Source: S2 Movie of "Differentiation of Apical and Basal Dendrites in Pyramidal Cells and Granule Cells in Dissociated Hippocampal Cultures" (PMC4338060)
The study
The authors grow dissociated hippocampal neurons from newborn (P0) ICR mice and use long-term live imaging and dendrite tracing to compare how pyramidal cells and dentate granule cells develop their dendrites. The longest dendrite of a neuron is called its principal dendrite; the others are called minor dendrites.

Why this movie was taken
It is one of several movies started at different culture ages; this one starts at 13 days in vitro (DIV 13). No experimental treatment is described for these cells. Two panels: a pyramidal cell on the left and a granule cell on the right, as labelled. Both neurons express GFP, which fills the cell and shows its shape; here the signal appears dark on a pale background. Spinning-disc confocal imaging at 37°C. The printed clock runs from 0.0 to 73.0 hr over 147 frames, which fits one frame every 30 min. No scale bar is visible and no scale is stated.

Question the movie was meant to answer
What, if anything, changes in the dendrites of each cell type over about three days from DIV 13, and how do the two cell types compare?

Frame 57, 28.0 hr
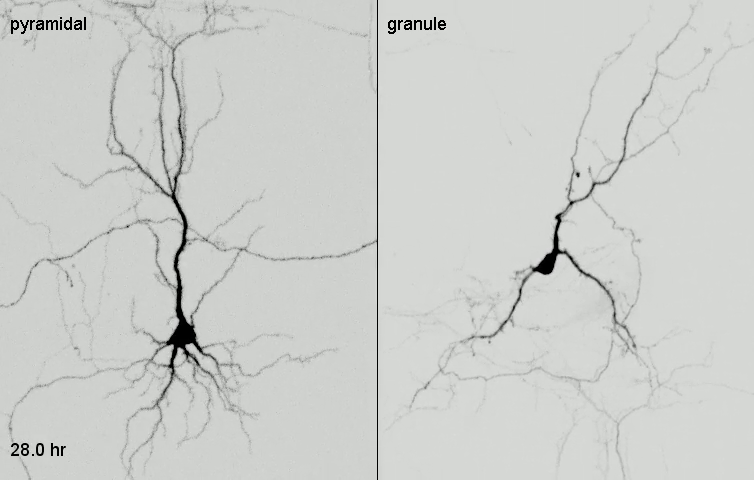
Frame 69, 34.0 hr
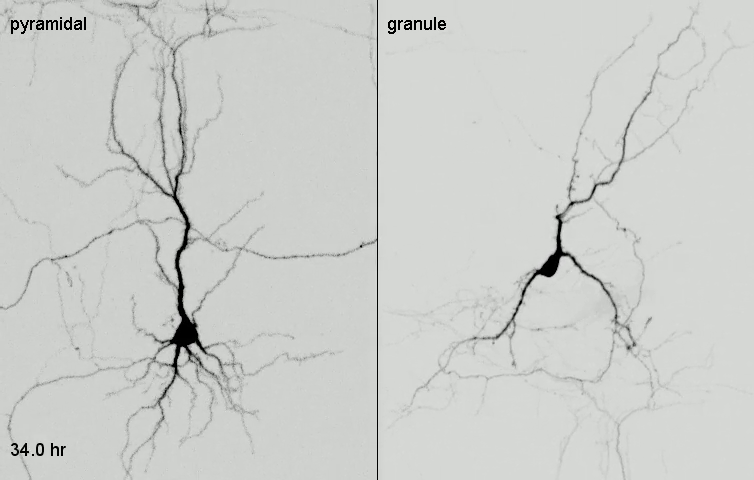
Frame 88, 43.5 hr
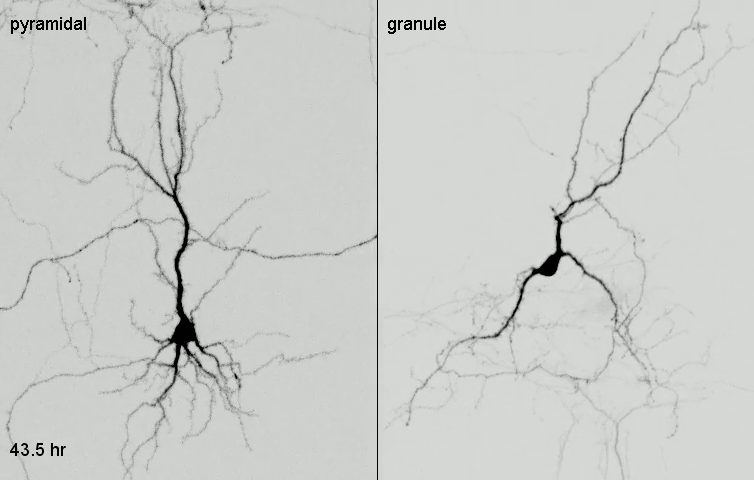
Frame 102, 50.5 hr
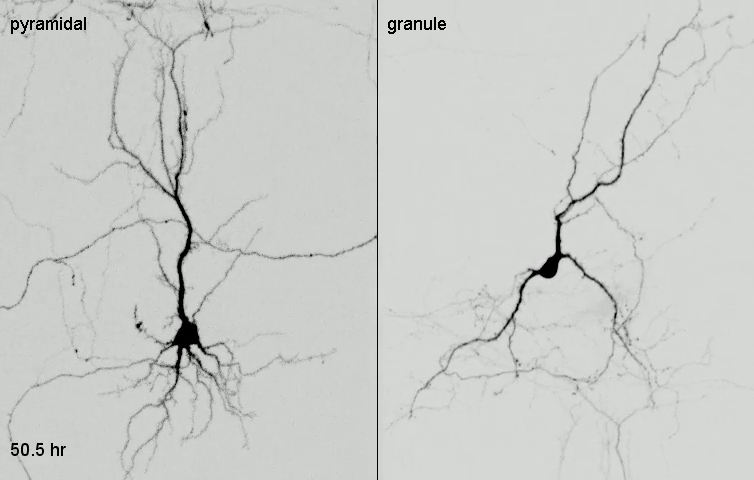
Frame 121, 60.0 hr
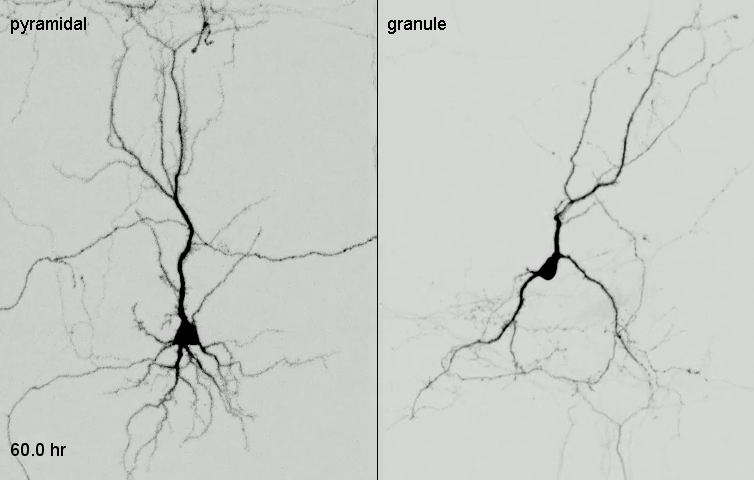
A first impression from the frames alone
Dark swellings appear in one pyramidal branch after another, as if bulk material were sent out in turn. Seen in sampled frames: compact dark swellings appear in different branches at different times. One is at the end of an oblique at about 31 hr (frame 63), one in the right part of the basal fan at 43.5 hr (frame 88), and one along the long rightward basal branch at 45.5 hr (frame 92). Swellings then sit on the curved process left of the soma from 47.5 hr (frame 96), and along a tuft branch at about 50 hr (frames 101-102). The notes describe only the curved-process swelling, as an isolated event. Established: growth-cone-like actin-rich waves travel along neurites of young hippocampal neurons. Inference: a polarised neuron at about DIV 14-15 may still emit such packets and allocate them among its dendrites, with episodes that rarely overlap. Independent local swellings, or swellings in overlying axons, would look similar at this sampling.

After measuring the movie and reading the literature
Brief dendrite swellings, not shown to be packets
In one cultured hippocampal pyramidal cell, five thin dendrite segments swelled briefly at different times; two clearly stayed in place, none could be followed out from the cell body, and their timing was no more orderly than chance.

By DIV 13 cultured pyramidal neurons have mostly stabilised their dendrites, according to the source paper. The first reader saw dark swellings in several branches at different times and proposed that the cell sends out packets of material in turn. Two things cannot be tested here: how material arrives between 30-min frames, and what the swellings contain.

The swellings are real: 5 of 5, in one cell. The oblique tip darkens at frames 62-63, a basal fan branch at 88-89, the long basal branch at 89-92, the curved process from about 91-93 to 111, and a thin process beside the trunk at 101-104. Local signal rises about 1.4- to 5-fold.

Kymographs of five dendritic paths show no continuous track from the soma (0 of 5), although the same method follows puncta along one axon-like process for hours. Two of five events, fan and trunk-side, stay within about 2 px. The other three do not settle the matter. The oblique event is too brief. The long-branch event shifts outward between frames 89 and 90 before moving back, and its proximal path brightens and stays brighter. The curved process loses proximal signal before and during its distal gain, and its kymograph has an earlier proximal band; slow outward transfer is possible there. At an inferred 0.57 um/px, known waves of 2-3 um/min could cross most of a dendrite between frames.

Turn-taking is unproven. One of ten event pairs overlaps. Random placement gives one or fewer overlaps in 27% of trials in the 51-frame window and 84% over the movie; with two weaker events added, 6% and 68%. The window was chosen around the events.

Transient blobs also occur in the granule cell and in 3 of 3 younger movies, but growth cones, debris and motion prevent a clean comparison. There is no second DIV 13 movie.

The parts of the paper read and the figures opened (1, 3, 4, 5, S1) do not report these swellings; Figs 2, 6 and 7 were not opened. The nearest known result is stochastic actin waves with widening at DIV 1 (PMC4805541); stalling dendritic actin blobs are known in flies (PMC6168249). What remains new is a single-cell example at a later age.

The best reading is independent local swelling or remodelling, about 55%, with outward delivery between frames at 25%, and crossing axons or focus, glial and beading effects sharing the rest. Minute-interval imaging with actin and volume markers would decide.

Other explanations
(a) Growth-cone-like actin waves or other outward delivery, partly unseen between frames (about 25%). For: known waves widen neurites and increase a volume marker, entering neurites stochastically (PMC4805541); the long-branch and curved-process measurements above. At an inferred 0.57 um/px (482 px soma; mean 154.5 um2), 2-3 um/min gives 105-160 px per frame, so transit could be missed. Against: 2 events sit still for 2 and 4 frames and one occupies its site for about 9 h; described waves are mostly from DIV 1-2. (b) Crossing or overlying axons (about 10%): trunk-side and fan events are in crowded places; the oblique and long-branch ends are isolated. (c) Focus change, unlabelled glia or mild beading (about 10%): glia are about half the cells but invisible here; compact beads and unchanged neighbours argue against focus alone. Ordered turn-taking: not supported. 1 of 10 event pairs overlaps (curved and trunk-side, frames 101-104); random placement gives one or fewer overlaps in 27% of trials in 51 frames and 84% in 147 frames. Adding two weak events gives 6% and 68%; the 51-frame window was chosen around the events.

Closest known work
Nearest: PMC4805541 (opened, passages): at DIV 1, actin waves enter different neurites stochastically, 1-2 per hour, 2-3 um/min, mostly outward, with increased volume marker. Same: transient widening in different neurites at different times. Differs: age, much lower rate, no resolved travel from the soma. PMC5741660 (opened, passages): similar waves at DIV 1-2. PMC6168249 (opened, passages): fly dendritic actin blobs, bidirectional, 1 um/min, stalling before branching; it cites Ruthel and Banker 1999 for waves reaching dendritic ends in hippocampal culture. PMC7886671 (opened, passages): reversible axonal varicosities, dendritic ones under excitotoxicity or nocodazole. PMC5372798, PMC12502544, PMC13538037: search results only. Left as new: only that rare transient swellings occur in one untreated pyramidal cell at about DIV 14-15.

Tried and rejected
Continuous travel from the soma: 0 of 5 dendritic kymographs, with 1 axon path as positive control. One packet passing from the fan (88-89) into the long branch (89-92): thought unlikely because both are visible at frame 89 and the branches appear to be different crossing dendrites, but the early outward shift means it is not excluded. Ordered non-overlap: not distinguishable from chance for the five events. Blob density: not usable; S1, S3 and S4 are dominated by growth, debris and motion, with registration drift up to 59 px in one panel. S1 basal kymograph: tip growth and retraction, no clean wave, so no positive control for waves themselves.

